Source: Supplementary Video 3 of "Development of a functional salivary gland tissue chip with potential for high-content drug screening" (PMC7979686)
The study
The authors isolate small cell clusters (acinar cells with intercalated ducts) from mouse submandibular glands or human parotid tissue and culture them in a degradable PEG hydrogel inside arrays of spherical microbubble wells moulded in PDMS. They test the resulting salivary gland mimetics as a possible platform for drug screening.

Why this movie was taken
It is an example of the assay that images many wells of one chip at once. Mouse (C57BL/6J) mimetics at day 7 of culture are loaded with Calbryte 520 AM, a calcium indicator that is brighter when intracellular calcium rises. The display appears to be false colour, from black through red and yellow to white with rising intensity; no colour key is shown. Each separate bright patch is the content of one well. The muscarinic agonist carbachol (CCh, 1 µM final) is added by pipette during the recording: at about 60 s by the methods, 30 s by a figure legend. The methods give one image every 5 s for about 3 min. No clock is printed, and the scale bar has no stated length.

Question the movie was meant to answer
Does the calcium signal in the wells change when carbachol is added, and if so, when and in which wells?

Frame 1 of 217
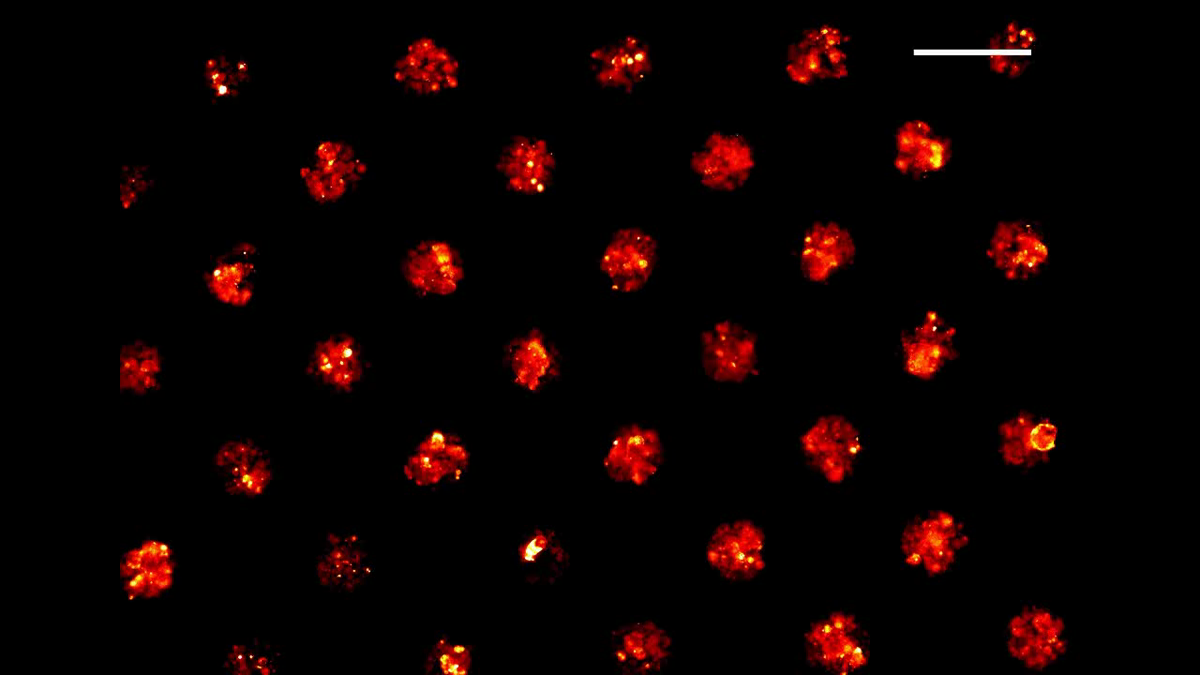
Each well holds a mimetic, a small cluster of mouse submandibular acinar and intercalated duct cells that has spent seven days in hydrogel. In native salivary glands, acetylcholine from parasympathetic nerves acts on acinar muscarinic receptors, mainly M3 with some M1. These drive Gq and phospholipase C to make IP3, which releases calcium from the endoplasmic reticulum, and store-operated entry then sustains the rise. Calcium opens apical TMEM16A chloride channels and basolateral potassium channels, so chloride, sodium and water move into the lumen as saliva. Carbachol stands in for the nerve, so the experiment asks whether this receptor-to-calcium pathway still works, well by well.

The mimetics are presumably at rest, since this first frame should precede carbachol. Nearly every well retains Calbryte, which requires esterase activity and reasonably intact membranes. Most clusters glow moderately and unevenly, while a few wells hold only scattered cells. Calbryte is a single-wavelength dye, so these differences may reflect cell number, loading or focus as much as resting calcium. The brightest spots could be calcium-overloaded, damaged cells or concentrated dye; one cluster carries a bright-rimmed sphere, possibly a cyst. Each well's change from its own baseline will therefore be the meaningful measure.

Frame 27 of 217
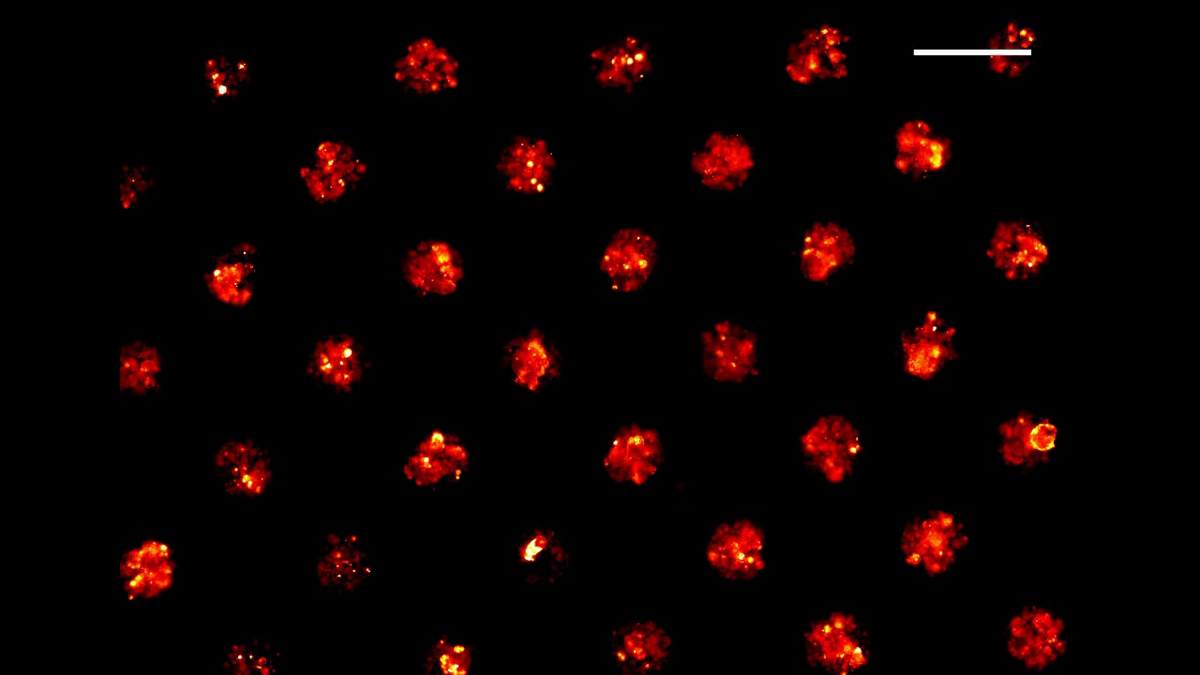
The mimetics are still at rest: each cluster keeps the cell-by-cell pattern it had at the start, with no wave or oscillation, and only a few single cells brighten slightly in one late image. With little muscarinic drive, IP3 should be low and its receptors mostly closed, while SERCA and plasma-membrane pumps balance the calcium leak. In living mice, submandibular acinar cells are likewise quiescent before nerve stimulation (PMC8352588).

The whole array loses about 1% of its Calbryte signal every ten frames. This slow, shared loss is probably bleaching or dye leakage, and it sets the baseline against which any calcium change must be judged.

The corner cluster beneath the scale bar goes almost completely dark for a single image and returns unchanged, while its neighbours stay lit. This is probably the pipette blocking the light rather than a calcium change, so carbachol may be about to arrive. Each image is held for three or four frames, giving about 61 images in all. This moment is therefore near 21 s if they span 3 min (one every 3 s), or 35 s if the stated 5 s interval holds.

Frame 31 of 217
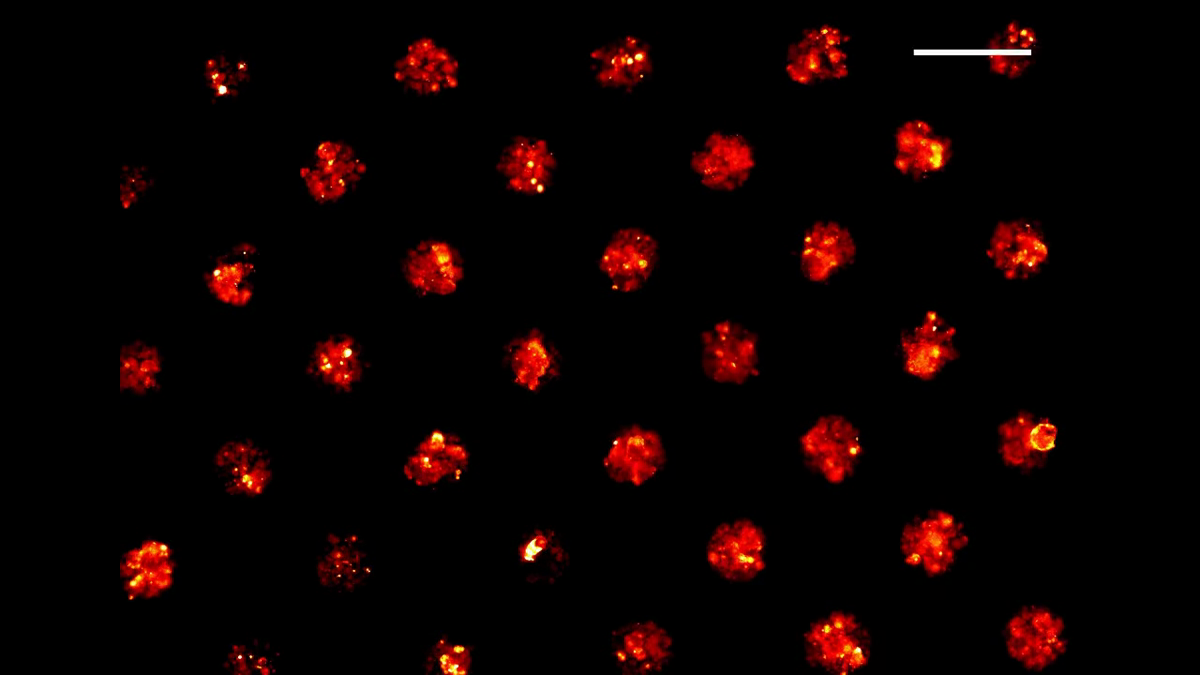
The mimetics probably still hold near-resting calcium, while fluid added by the pipette disturbs the view. Whole clusters on one side of the array brighten diffusely by about 7 to 13%, most in the lower right, while those at the opposite edge do not change. In the affected clusters bright and dim cells become less distinct: the arc in the central cluster softens, and separate bright cells in the cluster below it smear into a streak.

IP3-driven release should instead pick out individual cells and sharpen their contrast with silent neighbours. A position-dependent blur with little recruitment of single cells therefore fits an optical disturbance better, such as the liquid surface or pipette moving as carbachol goes in, though a small early calcium rise beneath it cannot be excluded.

This single imaging step comes one image after the corner cluster reappeared, near 24 s at 3 s per image or 40 s at 5 s. A real response should now appear cell by cell and spread to wells unaffected by the blur.

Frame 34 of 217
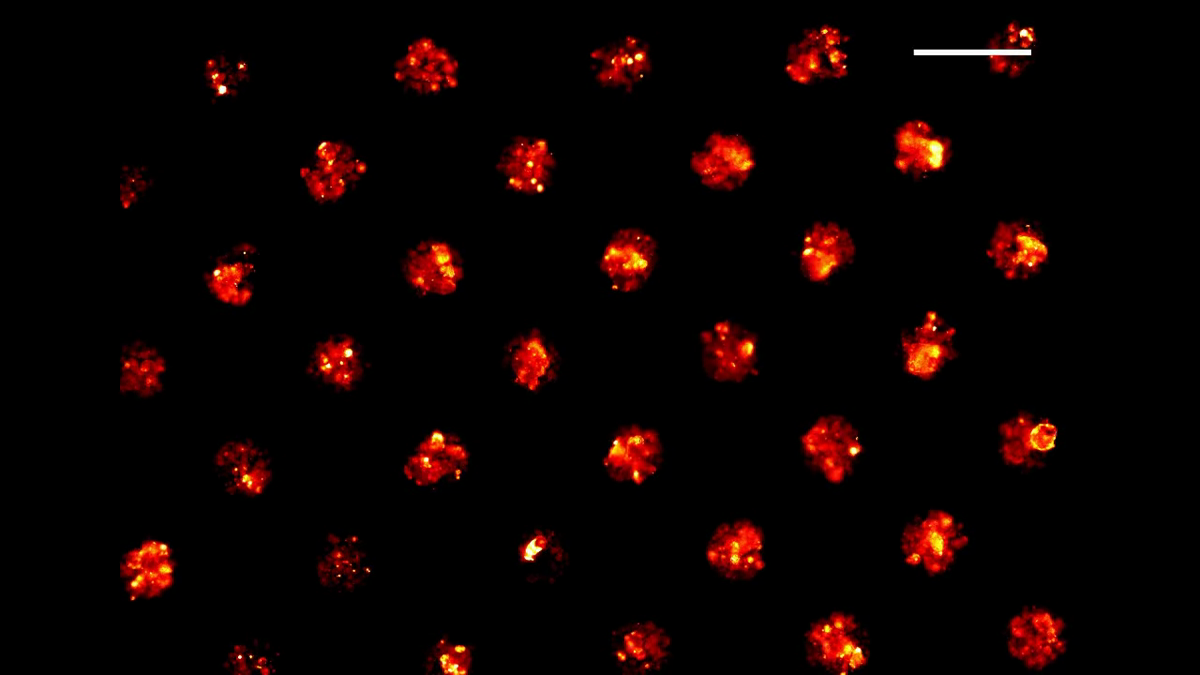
Many mimetics now release calcium, and the cell-by-cell pattern fits carbachol reaching them. About 40 separate cells or small groups brighten in 25 wells in a single step, most strongly in the centre and right of the array. In the central well with the bright arc, cells along one edge light up; in the well diagonally above it on the right, essentially one cell or small group does. Most left-hand wells respond weakly, although a few cells there also light up.

The diffuse blur of the previous image clears at the same time: dim parts of the lower-right clusters darken again and cell contrast returns. Focal brightening while the blur lifts favours receptor-driven IP3 release over focus or fluid movement, though two clusters at the left edge shift slightly.

Cells probably differ in muscarinic receptor number, type or health, and gel diffusion could delay the agonist. The right-hand lead may reflect where carbachol entered. The onset falls near 27 s at 3 s per image or 45 s at 5 s, just after the probable pipette shadow.

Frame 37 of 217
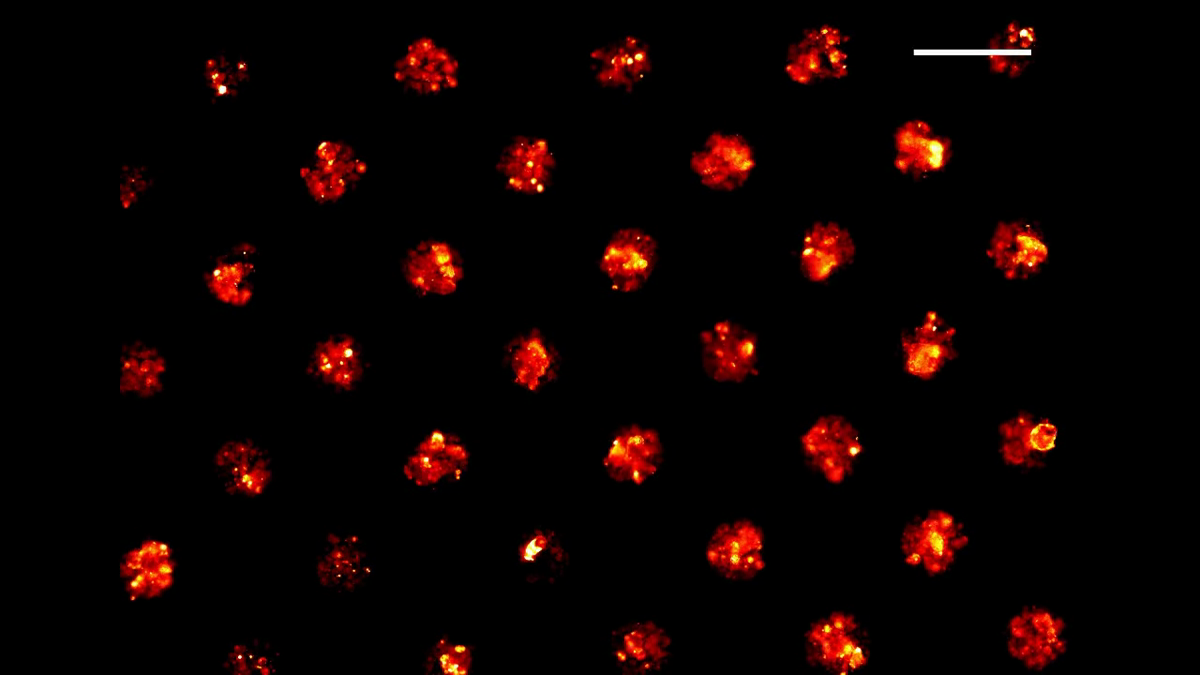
The mimetics do not visibly change here, because these frames repeat the same captured image. No calcium kinetics can be read from the pause: it is neither a plateau nor a stalled response.

In mouse submandibular acini, carbachol usually gives a store-release peak within about 12 s, then a plateau often carrying oscillations (PMC6706108). The next new image should show whether the patchy onset grows into such a peak.

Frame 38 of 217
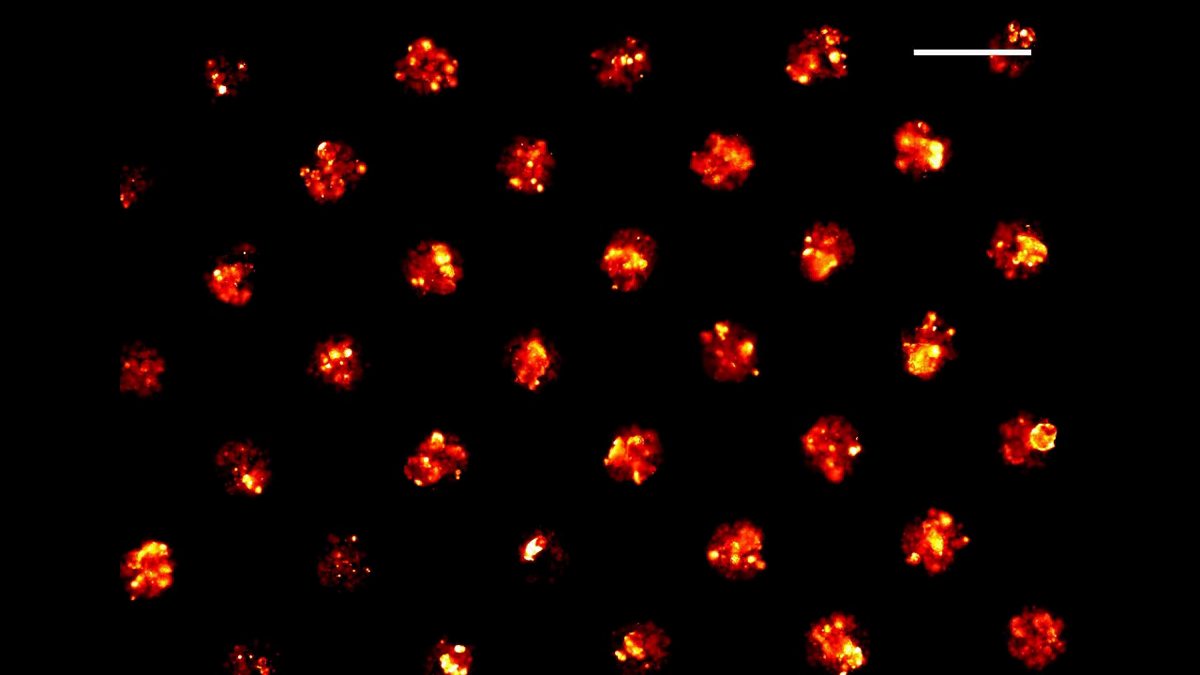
The carbachol response now spreads across the whole array: 33 of 35 wells gain Calbryte signal in one step, typically by about 14%. Some 70 cells or small groups light up, each with distinct neighbours that stay dim. In one central cluster a pair of dim cells at the lower edge lights up; in another to its lower right, a group at the top and a single rim cell brighten. Cluster outlines stay in place, so this is IP3-driven store release in many cells at about the same time rather than movement.

Left-hand wells join in, about one image after the first right-hand ones. Wells nearest the left edge still lag, which fits carbachol spreading from the other side, although the spread in timing is only an image or two. A few sparse wells barely change; their cells may be damaged, ductal or low in receptors.

The cyst-like sphere brightens too, so it is probably living, responsive tissue rather than merely trapped dye. Gap junctions could help neighbours respond together, but one step cannot show spread.

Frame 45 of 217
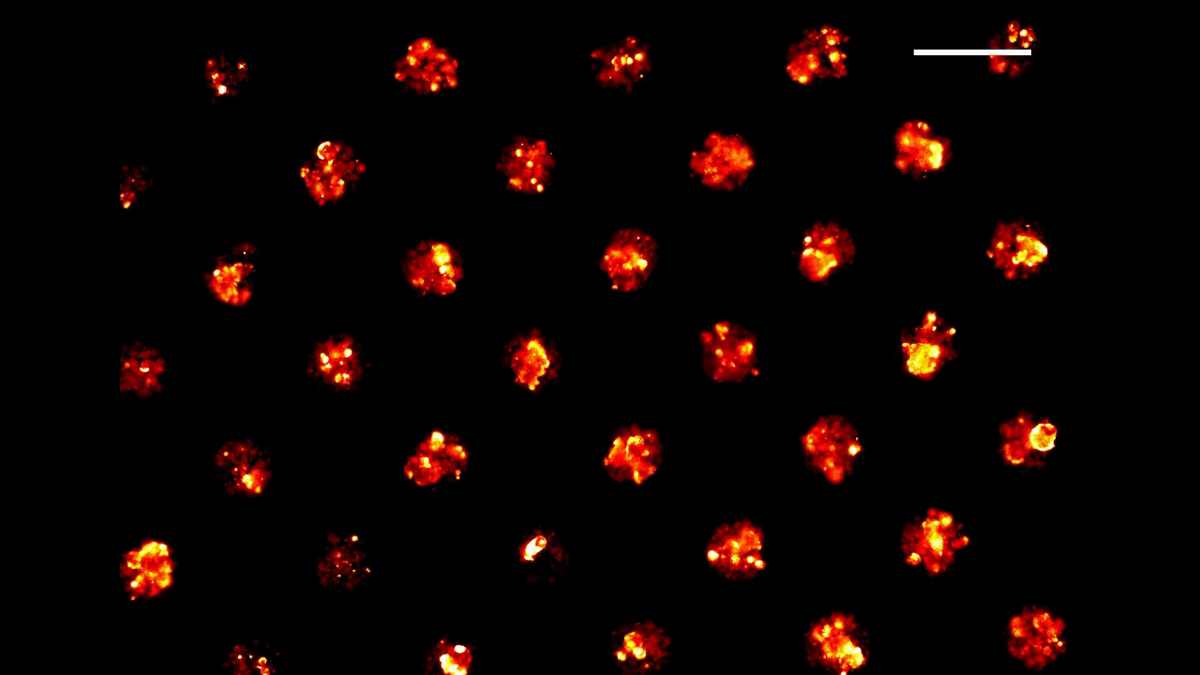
The carbachol response reaches its peak. The array as a whole climbs to about one third above its pre-stimulus signal, with 25 of 35 wells still gaining and almost none losing. The onset-to-peak time is only about three or four images, roughly 10 to 20 s, as expected for emptying of IP3-sensitive stores.

Within this shared rise, cells keep their own timing. In a mid-left cluster, cells along one side and at the lower edge join late and stay bright. In the arc-bearing central well the flank patch fades as the arc brightens, and a protruding cell on the arc-topped upper-left cluster is already dimming. IP3 receptors in some cells are still releasing calcium while SERCA and plasma-membrane pumps have begun clearing it in others.

Rims brighten around the cyst-like sphere and in a ring of cells on the same cluster, but outlines and positions do not shift, so a focus change is not needed to explain them. Cells around a lumen would give such a ring. This is near 36 s at 3 s per image or 60 s at 5 s.

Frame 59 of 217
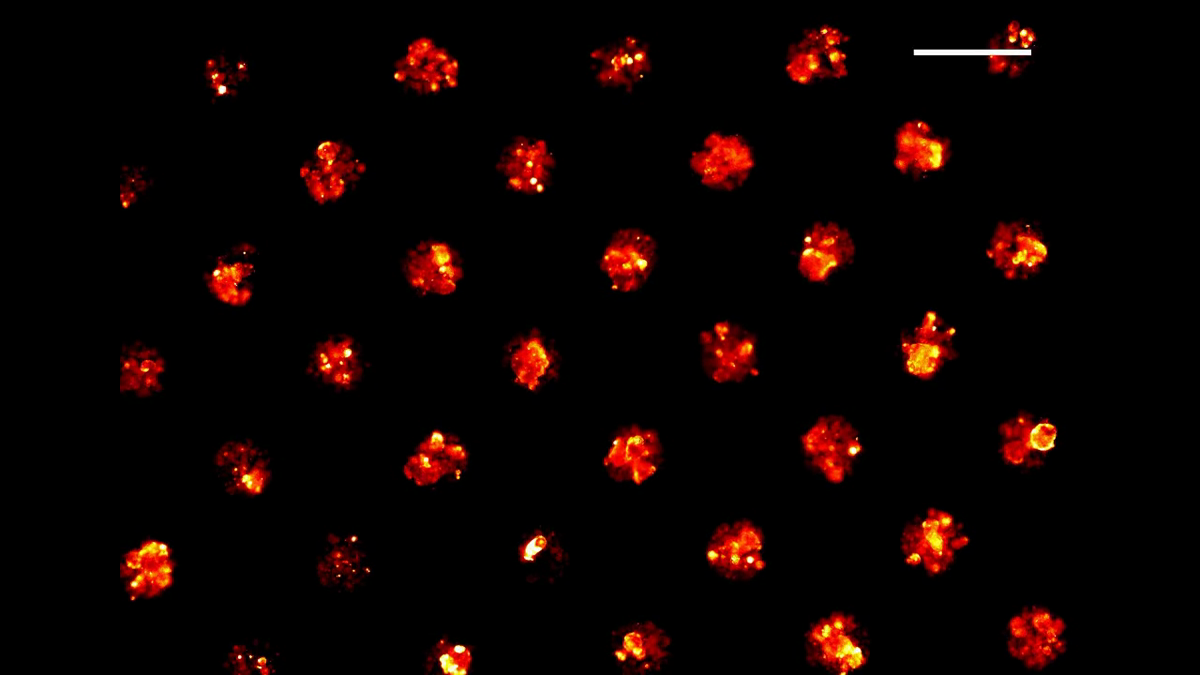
The mimetics begin to clear the calcium released by carbachol. Signal falls steadily, image by image, in 31 of 35 wells, and the array drops from about 34% to 21% above its pre-stimulus level. The brightest patches in the central clusters, the arc on the upper-left cluster and the cyst-like sphere all decline together.

The loss is about six times faster than the baseline fading, so bleaching or dye leakage cannot explain most of it. SERCA and plasma-membrane pumps removing cytosolic calcium as store release wanes fits better, and these bright structures, which rose with the ordinary cells, now fall with them.

Recruitment has not entirely stopped: one cell of a bright pair in an upper-row cluster lights up as the fall begins and stays bright throughout, although its partner does not. Such late cells suggest that receptor drive persists while the population peak passes. This is near 48 s at 3 s per image or 80 s at 5 s.

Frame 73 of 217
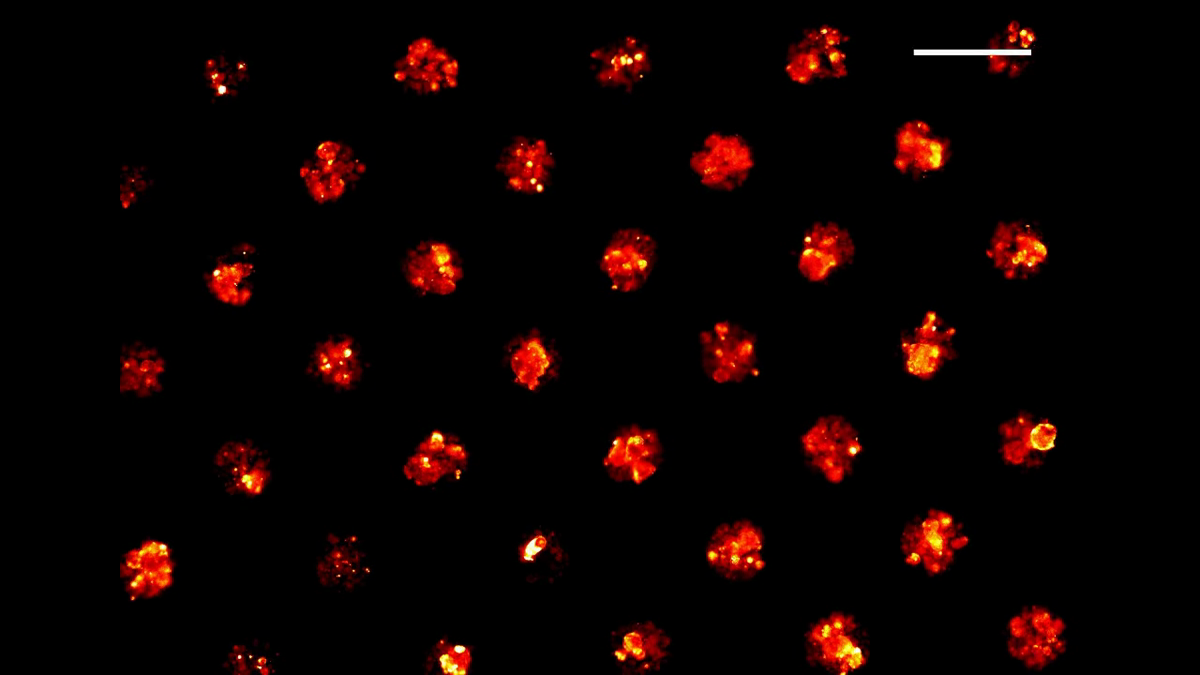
Calcium keeps falling across the mimetics after the carbachol peak, but more slowly: the array drops from about 21% to 12% above its pre-stimulus level, with nearly every well declining. The lower bright cells of the cluster right of centre, the rimmed sphere and the arc on the upper-left cluster all fade. The fall is still several times faster than the baseline loss, so pump clearance probably dominates, with bleaching adding to it.

Individual cells fire against this decline. A rim cell in the cluster right of centre flashes more than once, a flank cell in the mid-left cluster gives a brief second rise after its main peak, and a cell at the edge of a top-row cluster slowly gains signal. Repeated release from single cells suggests that stores are refilling and IP3 is still being made, as in acini exposed to carbachol, where oscillations ride on the falling phase and plateau.

This is near 60 s at 3 s per image or 100 s at 5 s. No new array-wide rise begins here, so a 60 s addition on the 3 s clock is not supported.

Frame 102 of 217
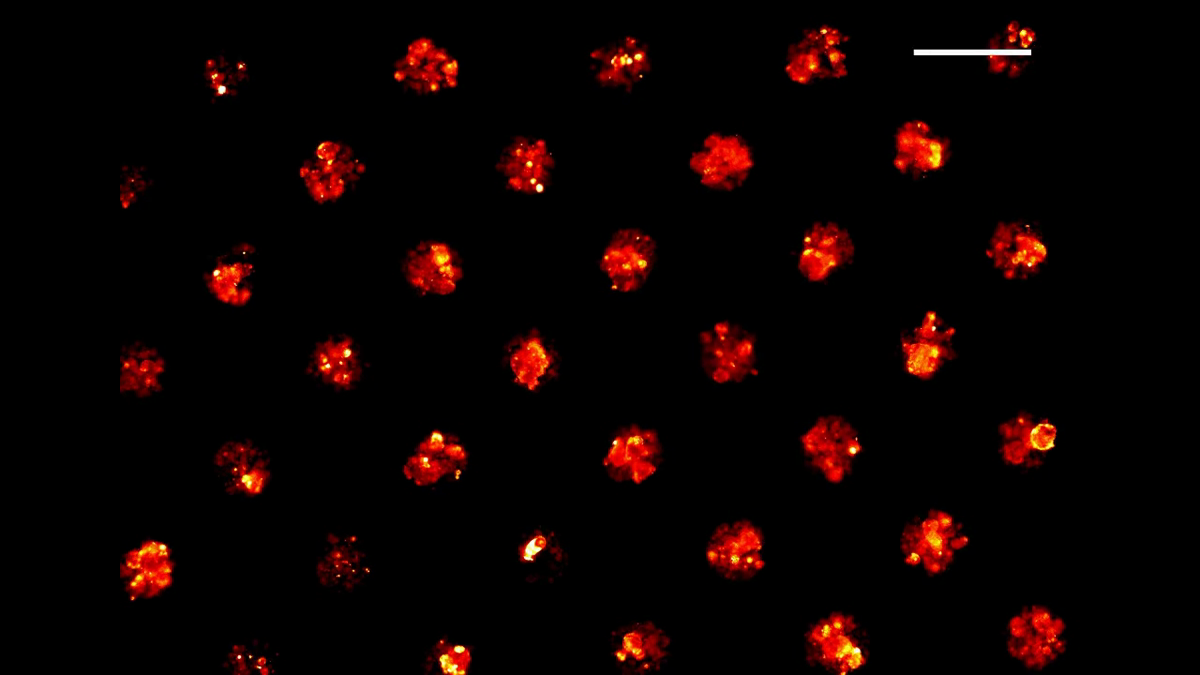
The mimetics pass from a shared response into separate single-cell firing. The population signal sinks only slowly now, from about 12% to 6% above its pre-stimulus level, and roughly half of that loss matches the baseline fading. The arc and lower cells of the central cluster and the rimmed sphere continue to fade with it.

Over this decline, six or seven cells flare in each new image, spread across most wells. A protruding cell on the upper-left cluster, which had peaked with the main response and returned to rest, more than doubles its signal and fades within a few images. A cell on its opposite side, a flank cell in the mid-left cluster and one cell of the bright pair in the next cluster along the row fire at other times.

A silent cell that fires again must have kept or refilled its store. Cycles of IP3-receptor opening and SERCA reuptake during continued muscarinic drive explain this well. Neighbours usually stay quiet, so calcium does not visibly spread between cells at this sampling rate.

